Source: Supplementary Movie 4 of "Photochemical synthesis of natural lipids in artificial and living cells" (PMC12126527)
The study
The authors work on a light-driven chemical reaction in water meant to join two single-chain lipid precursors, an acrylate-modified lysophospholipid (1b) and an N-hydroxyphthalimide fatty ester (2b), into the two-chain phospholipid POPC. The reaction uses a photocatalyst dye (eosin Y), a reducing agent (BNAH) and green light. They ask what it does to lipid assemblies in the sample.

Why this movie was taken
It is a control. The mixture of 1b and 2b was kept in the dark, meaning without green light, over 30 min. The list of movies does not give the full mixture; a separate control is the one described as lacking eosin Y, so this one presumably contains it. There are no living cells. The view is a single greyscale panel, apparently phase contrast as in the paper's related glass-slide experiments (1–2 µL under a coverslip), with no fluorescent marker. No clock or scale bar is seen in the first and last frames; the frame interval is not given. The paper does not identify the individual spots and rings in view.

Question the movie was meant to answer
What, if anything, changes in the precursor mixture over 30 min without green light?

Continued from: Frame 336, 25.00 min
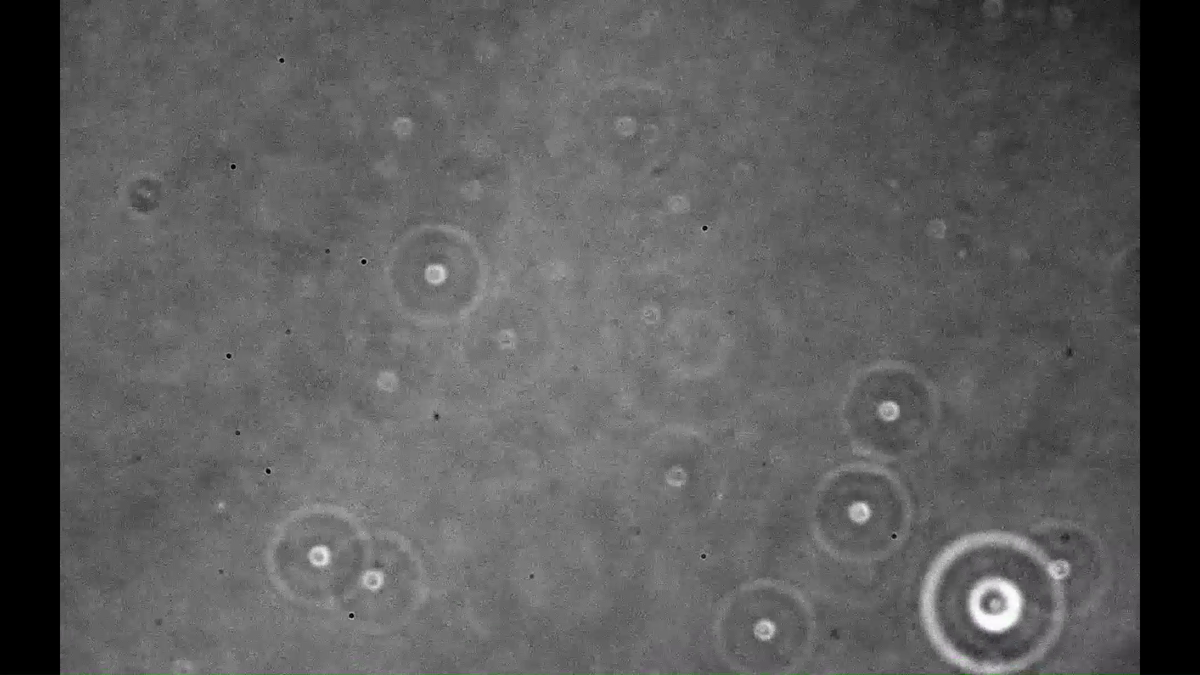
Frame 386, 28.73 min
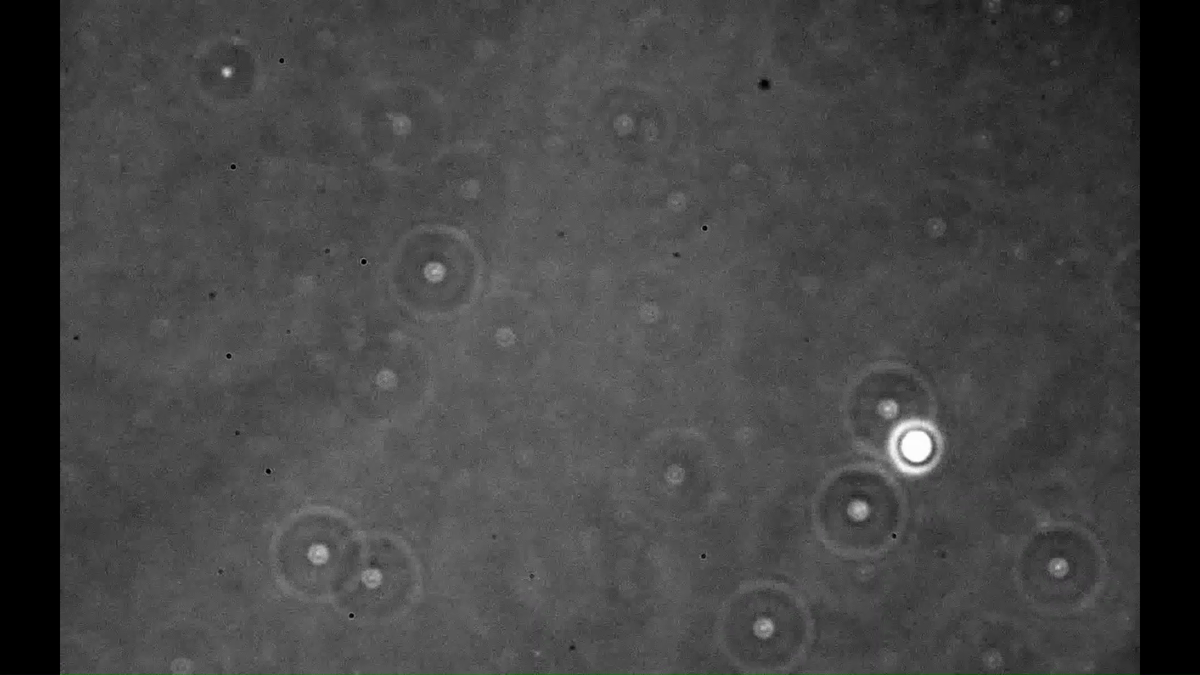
Without green light, the large droplet or aggregate stays mobile, so its entry did not lead to attachment. It drifts up from the lower right, its halo overlapping the upper adhered body at the right several times between about 26.4 and 28.1 min; each time it moves off, that neighbour's centre is where it was. By 28.73 min it lies just beside that neighbour. Its halo swings repeatedly: it tightens by 25.45 min, widens to nearly twice that at 26.12 min, tightens again by about 26.7 min, and reaches the same maximum at 27.09 and 27.39 min before tightening in steps until only a compact bright disc with a close ring remains. The ring can lose more than a quarter of its width in five seconds. The adhered halos barely change, so the body itself is probably bobbing up and down through the focal gradient. These reversals count further against dissolution or loss of material. Even near focus its centre looks solid, favouring a dense droplet or aggregate over a thin-walled vesicle, though its composition remains unknown.

At the left, a body, perhaps the same wanderer, again alternates between dark and bright centres. A blurred one covers a faint fixed body at 27.46 min and leaves it unchanged by 28.13 min. All seven strong-haloed bodies stay attached, and no fusion, tube or clear membrane appears.

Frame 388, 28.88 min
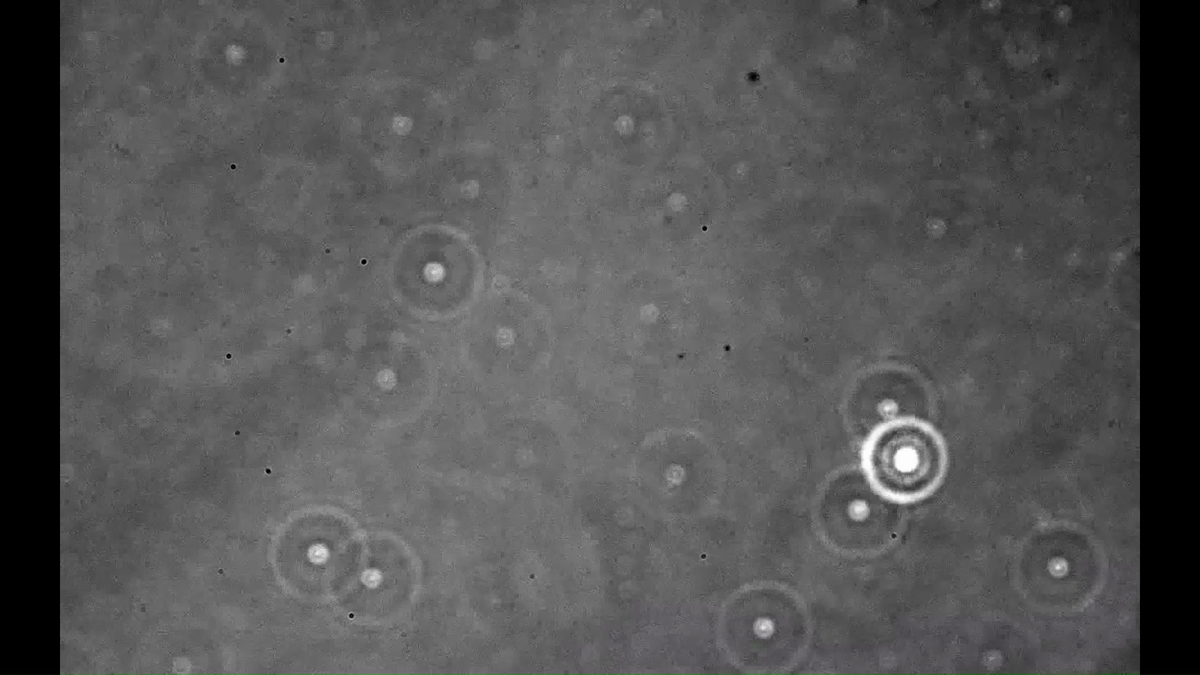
Without green light, the large droplet or aggregate stays mobile and probably moves back out of focus, rather than growing or turning into a vesicle. In nine seconds its outer ring widens by roughly two-thirds while its bright core shrinks and finer rings appear between them, and the body shifts slightly back toward the gap between the two adhered bodies at the right. The adhered halos barely change, so the focus has not moved. Real swelling would also require several times more material within seconds. The concentric rings are therefore probably diffraction, not stacked membranes, and both adhered neighbours keep separate centres.

At the upper left, a smaller drifting body trades a sharp point for a softer centre and a broad, faint halo like those of the fixed bodies. It may be approaching their level, but it is still moving, so attachment is unproven. A mobile dark body near the top blurs and sharpens again, another sign of rapid vertical motion. All seven strong-haloed bodies stay attached, with no visible fusion or membrane.

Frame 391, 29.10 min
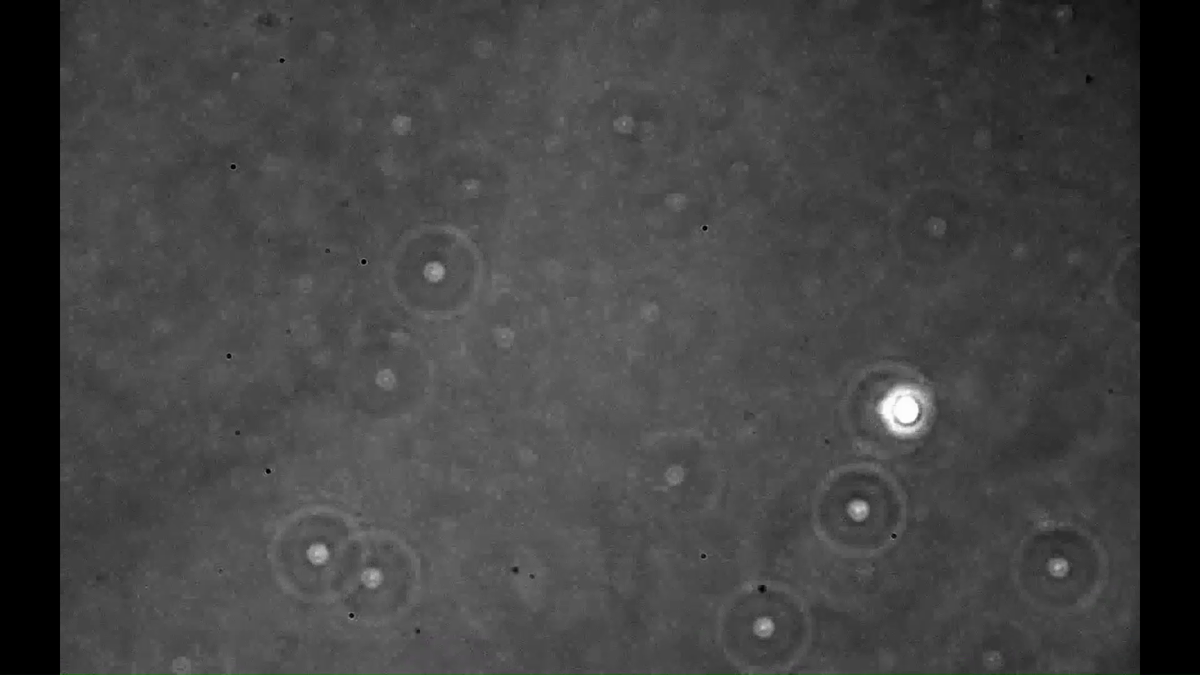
Without green light, the large droplet or aggregate remains mobile and drifts back to the upper of the two adhered bodies at the right. The widening of its ring in the last note lasted only seconds: by 28.96 min the ring has tightened around a broad, solid-looking core, and by 29.10 min it is more compact still. The adhered halos keep their sizes, so the body itself has probably returned toward focus. Material could hardly be gained and lost that quickly.

At 29.10 min its glare covers the adhered body's centre. That neighbour's broad halo remains around its original position, which argues against fusion or displacement, but contact is unresolved until they separate.

The upper-left body did not attach as I suggested it might: by 28.96 min it has moved and become a sharp point without its broad halo. A dark body now lies over the halo of the lowest adhered one, probably at another depth. No clear membrane has formed.

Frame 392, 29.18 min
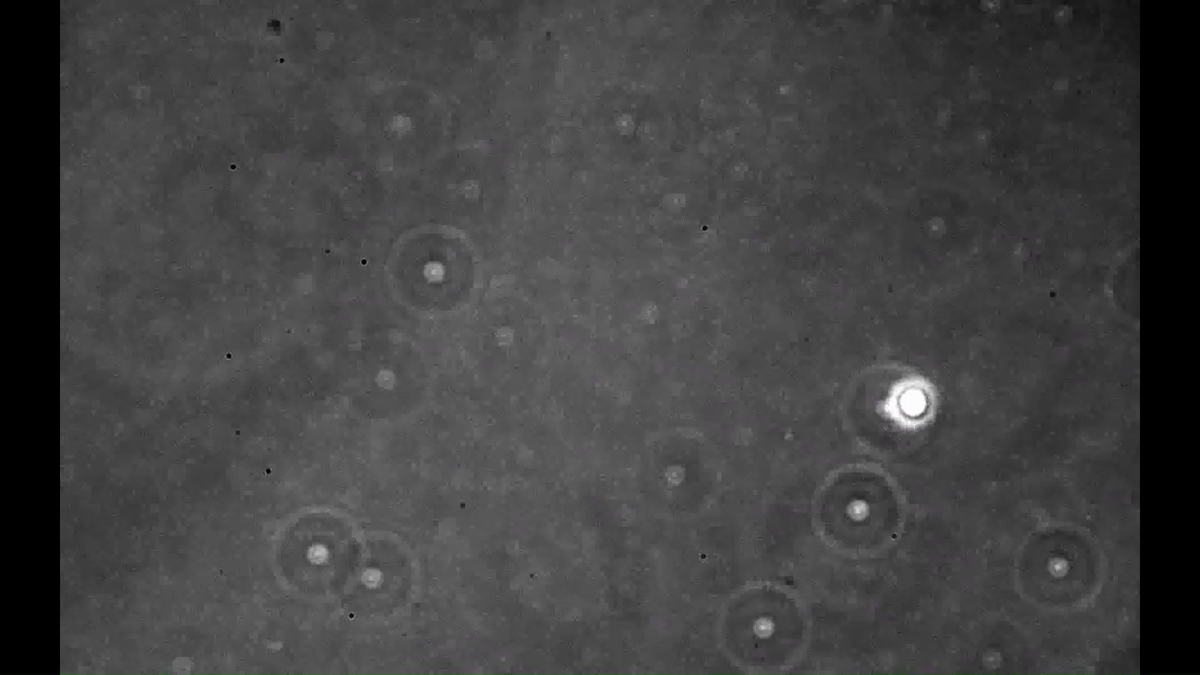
In the dark, the large droplet or aggregate begins to draw away from the adhered body it was covering, and so far the encounter looks like overlap rather than fusion. In about five seconds its core shifts slightly up and to the right, while the bulge on its left edge stays in place, inside the adhered body's unmoved halo. The bulge is therefore most likely the neighbour's own centre coming back into view, not a bud or tube growing from the large body. The two glares still touch; full separation would rule out merging, though not transfer of a little lipid.

The large body's outer glow tightens a little around a solid core while the other adhered halos barely change, probably because it is still moving closer to focus. Small dark bodies elsewhere shift or fade as they drift. All seven strong-haloed bodies stay on the glass, and no clear membrane appears.

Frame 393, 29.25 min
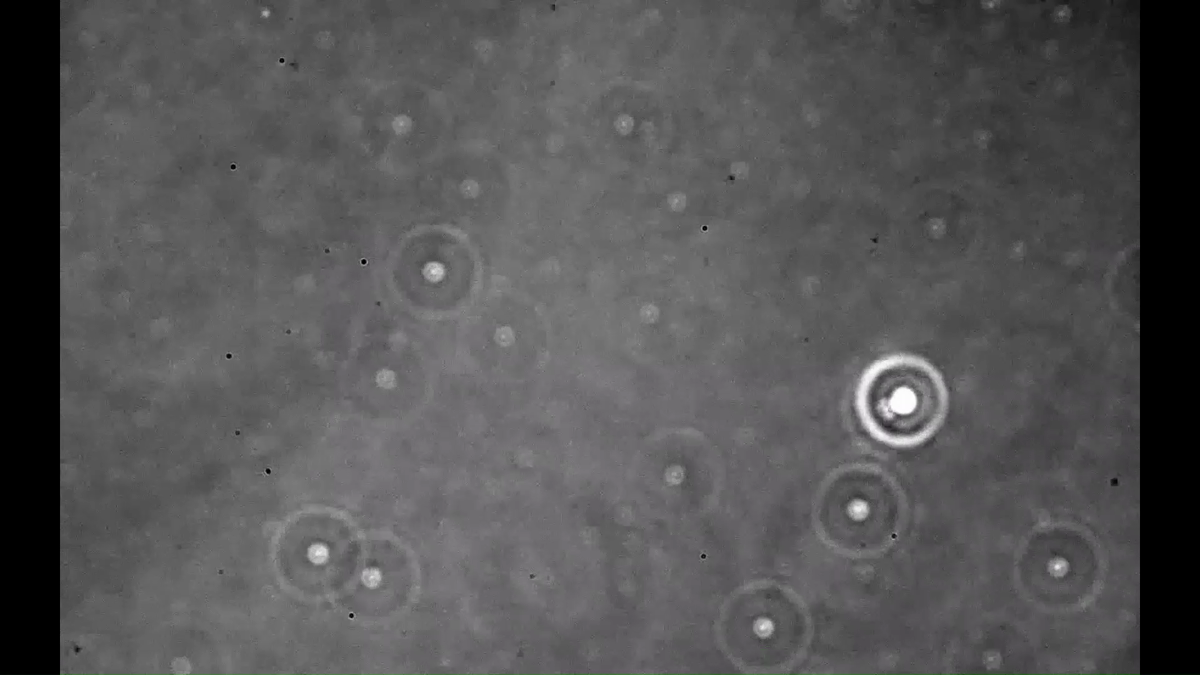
In the dark, the large droplet or aggregate stays mobile and swings back over its adhered neighbour, so the drawing away I described in the last note did not last. Within about four seconds its core shifts left and its outer ring roughly doubles in width, while the halos of the other adhered bodies do not measurably change. The body has therefore probably moved vertically out of focus again; real swelling would need several times more material in seconds.

The small bulge beside the core keeps its place while the core moves, which strengthens its reading as the neighbour's own centre. The two remain distinguishable even at this overlap, arguing against fusion, though their glares still touch. The ring now nearly matches the adhered halos in width, so the large body may be near their level, but similar widths have been fleeting before and attachment is unproven.

The dark body over the lowest adhered halo has left that neighbour unchanged. All seven strong-haloed bodies stay attached, and no clear membrane appears.

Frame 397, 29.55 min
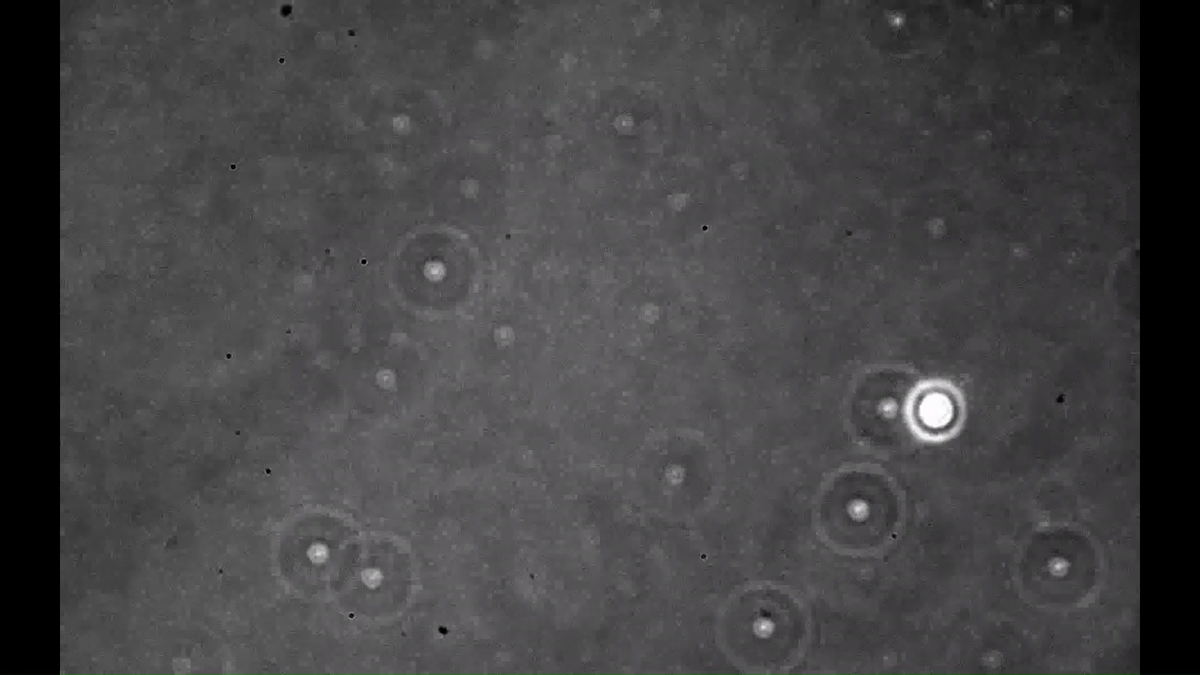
Without green light, the large droplet or aggregate leaves its adhered neighbour without merging. It drifts to the right over about 18 seconds, and by 29.55 min a dark gap separates its ring from the neighbour's centre. That centre is the bulge seen earlier, still in the same place, with its broad, faint halo intact. The encounter therefore caused no fusion, capture or visible displacement, though transfer of a little lipid cannot be excluded. They may have passed at different depths, in which case it says little about whether these bodies can fuse on contact.

The large body's ring stays wide until 29.40 min, then tightens around a broad, solid-looking core while the adhered halos barely change. It has probably moved back toward focus, so its brief match with their halo width did not signal attachment. Smaller bodies still pass through, all seven strong-haloed ones stay on the glass, and no clear membrane appears.

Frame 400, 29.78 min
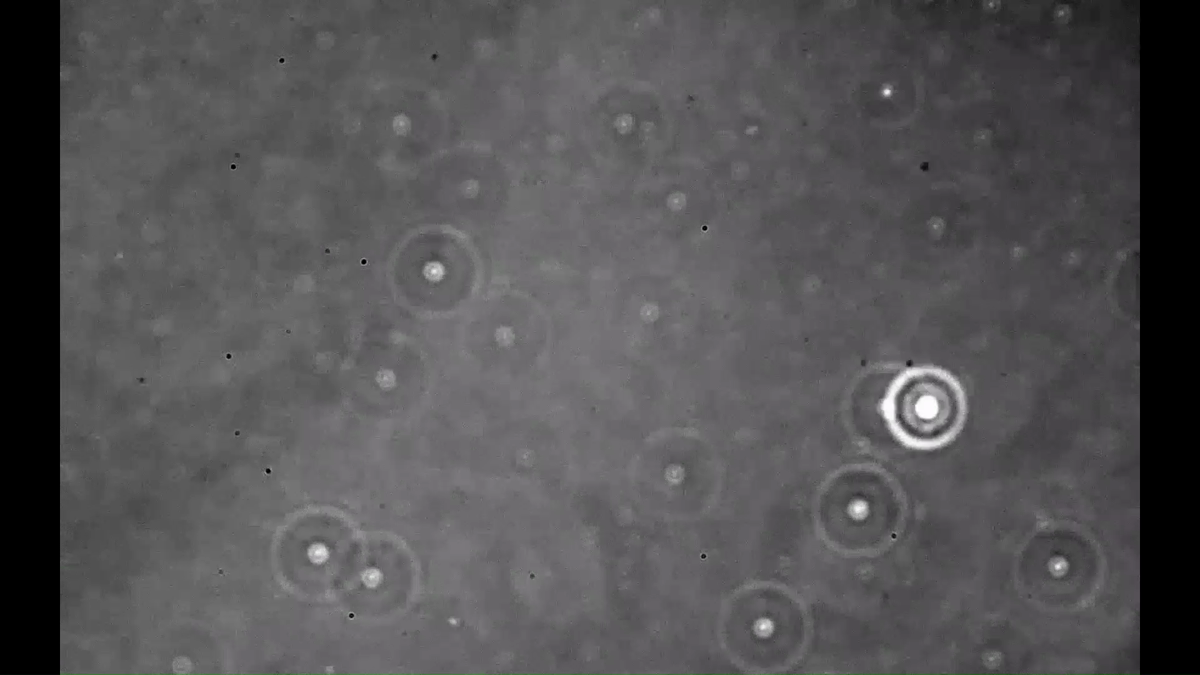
Without green light, the large droplet or aggregate keeps wandering, and the departure I described in the last note was brief. It drifts back over the upper adhered body at the right until about 29.70 min, then moves partly away again. The neighbour's centre stays visible throughout, first inside the ring and then as a bulge on its left edge, always at its original position. A second pass without merging or capture supports overlap at different depths, though transfer of a little lipid cannot be excluded.

The large body's ring tightens by 29.63 min, then widens sharply as finer rings return around a smaller core. The established halos keep nearly the same width, so the body itself has probably crossed toward and away from focus rather than swelled.

At the upper right, a smaller body drifts inward, softening and then sharpening to a point, probably by similar vertical motion. All seven strong-haloed bodies stay attached, and no clear membrane appears.

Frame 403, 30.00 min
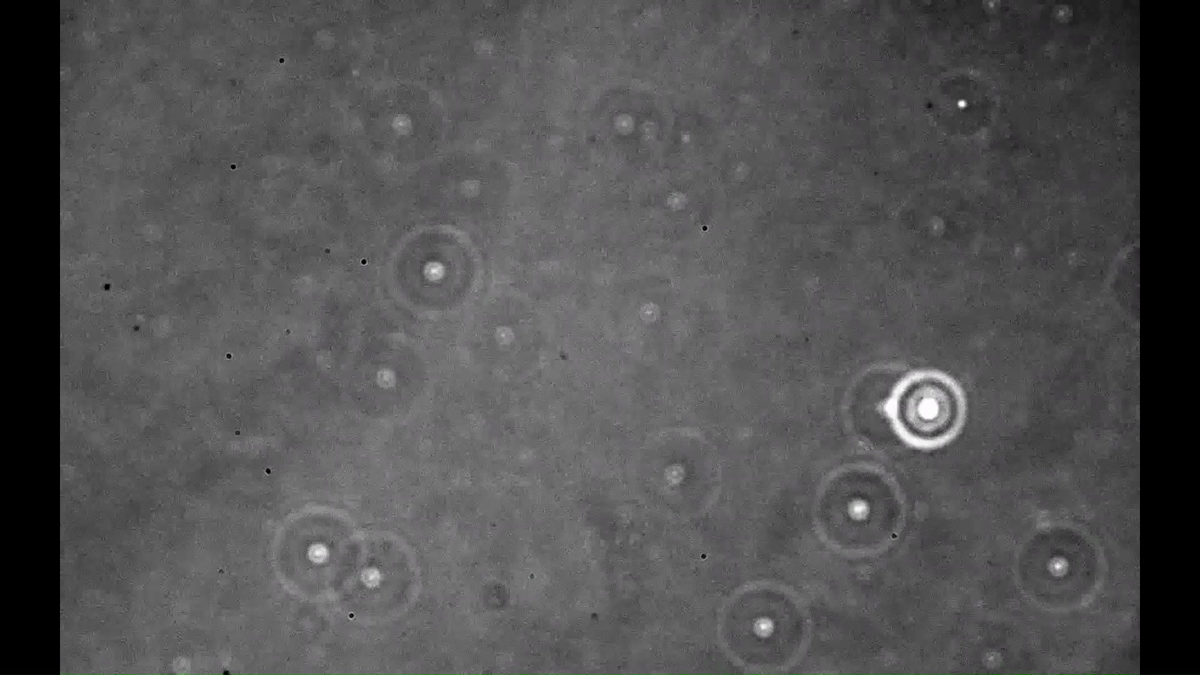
Without green light, the large droplet or aggregate ends the 30 min still mobile and unmerged. In about 13 seconds it edges right, swings left over its adhered neighbour, then returns. The neighbour's fixed centre appears as a bulge outside the ring, then inside it, then outside again, so another overlap, after several since about 26.4 min, leaves no visible fusion or capture. The ring barely changes width, so the body probably stays near one depth. Reversals while its neighbours stay still suggest Brownian motion or local eddies rather than steady flow. The upper-right body also moves on, briefly becoming a small ring before returning to a point, probably by crossing focus.

All seven strong-haloed bodies remain attached; when the adhered halos had this same width, at about 2 to 3 min, only three were on the glass, so the rise is not a focus effect. Over 30 min the dark mixture has drifted and deposited on glass without forming recognisable vesicles or tubes. More attached bodies or wider halos would therefore be weak evidence of synthesis under light. The images cannot exclude some POPC or structures below resolution; that needs chemical analysis.

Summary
This cell-free mixture combines a single-chain lysophospholipid precursor (1b), which probably favours micelles, with a hydrophobic ester (2b). Joining them would make two-chain POPC, which in other work packs into bilayers. Without green light, the mixture moves and deposits but builds no recognisable membrane. At 0.00 min it holds sparse, compact bodies, probably droplets or aggregates. Two strong-haloed ones already hold their places on the glass. Five more wander in and stop, at about 1.6, 4.0, 7.1, 11.3 and 19.3 min, and none of the seven leaves. Fainter bodies also accumulate, at least four of them between about 11.4 and 15 min. Halos widen and tighten together, sharply near 0.4–0.75, 7 and 16.4 min, so focal change explains this better than growth. A large, mobile body enters around 24.1 min. Its halo swings several times between narrow and wide, probably as it bobs through focus, and it overlaps adhered neighbours repeatedly from about 24.8 min to the end. The overlapped centres stay put and distinguishable whenever visible, so no fusion is seen.

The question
Without green light, bodies drift and more of them attach to glass, but no clear vesicle, tube or network forms. The movie answers the question partly. It is fairly clear for structures visible by phase contrast: 0.00, 15.22 and 30.00 min show compact or haloed bodies throughout. The adhered layer lies closest to focus from about 7.5 to 16.3 min, and no thin wall shows there either. For comparison, the same paper's illuminated movie (Supplementary Movie 1) starts with similar haloed bodies but soon shows dark-walled, budding vesicles and later a tube, while sampled frames of the control lacking eosin Y (Supplementary Movie 5) show only haloed bodies. Focal changes make apparent sizes unreliable here, but the rise in attached bodies is real: at the same halo width, three strong-haloed ones are in view at 2–3 min and seven at 29–30 min. Small or out-of-focus vesicles could be missed. The movie cannot show whether a little POPC forms. That needs chemical analysis, with imaging light checked for wavelengths eosin Y absorbs.

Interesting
First, attached bodies accumulate and the strong-haloed ones never leave. Each of the five strong-haloed arrivals can be followed wandering before it stops, so they were delivered, not grown in place. A carpet of tiny points brought into focus near 7 and again at 16.34 min has about six in ten points in the same places, so much of it is probably stuck to the surface too. They may sediment or cream onto one surface and adhere there. I am confident of attachment but not of its cause. Z-stacks of both glass surfaces, inverted chambers and passivated glass would test this.

Second, close neighbours stay separate, including the lower-left pair from 19.25 to 30.00 min and two mobile bodies that overlap at about 18.4–18.6 min and part. A coat of 1b might stabilise droplets against coalescence, or the bodies may be solid or not touching. Absence of visible merging is clear; the mechanism is a guess. Varying 1b while bringing bodies together with optical tweezers would test it.

Third, the large body stays mobile and looks solid near focus, around 28.73 and 29.18 min. It could be an ester-rich droplet or a lipid aggregate. I favour something dense over a thin-walled vesicle with moderate confidence. Raman imaging, a lipid dye and samples of 1b or 2b alone could identify it.

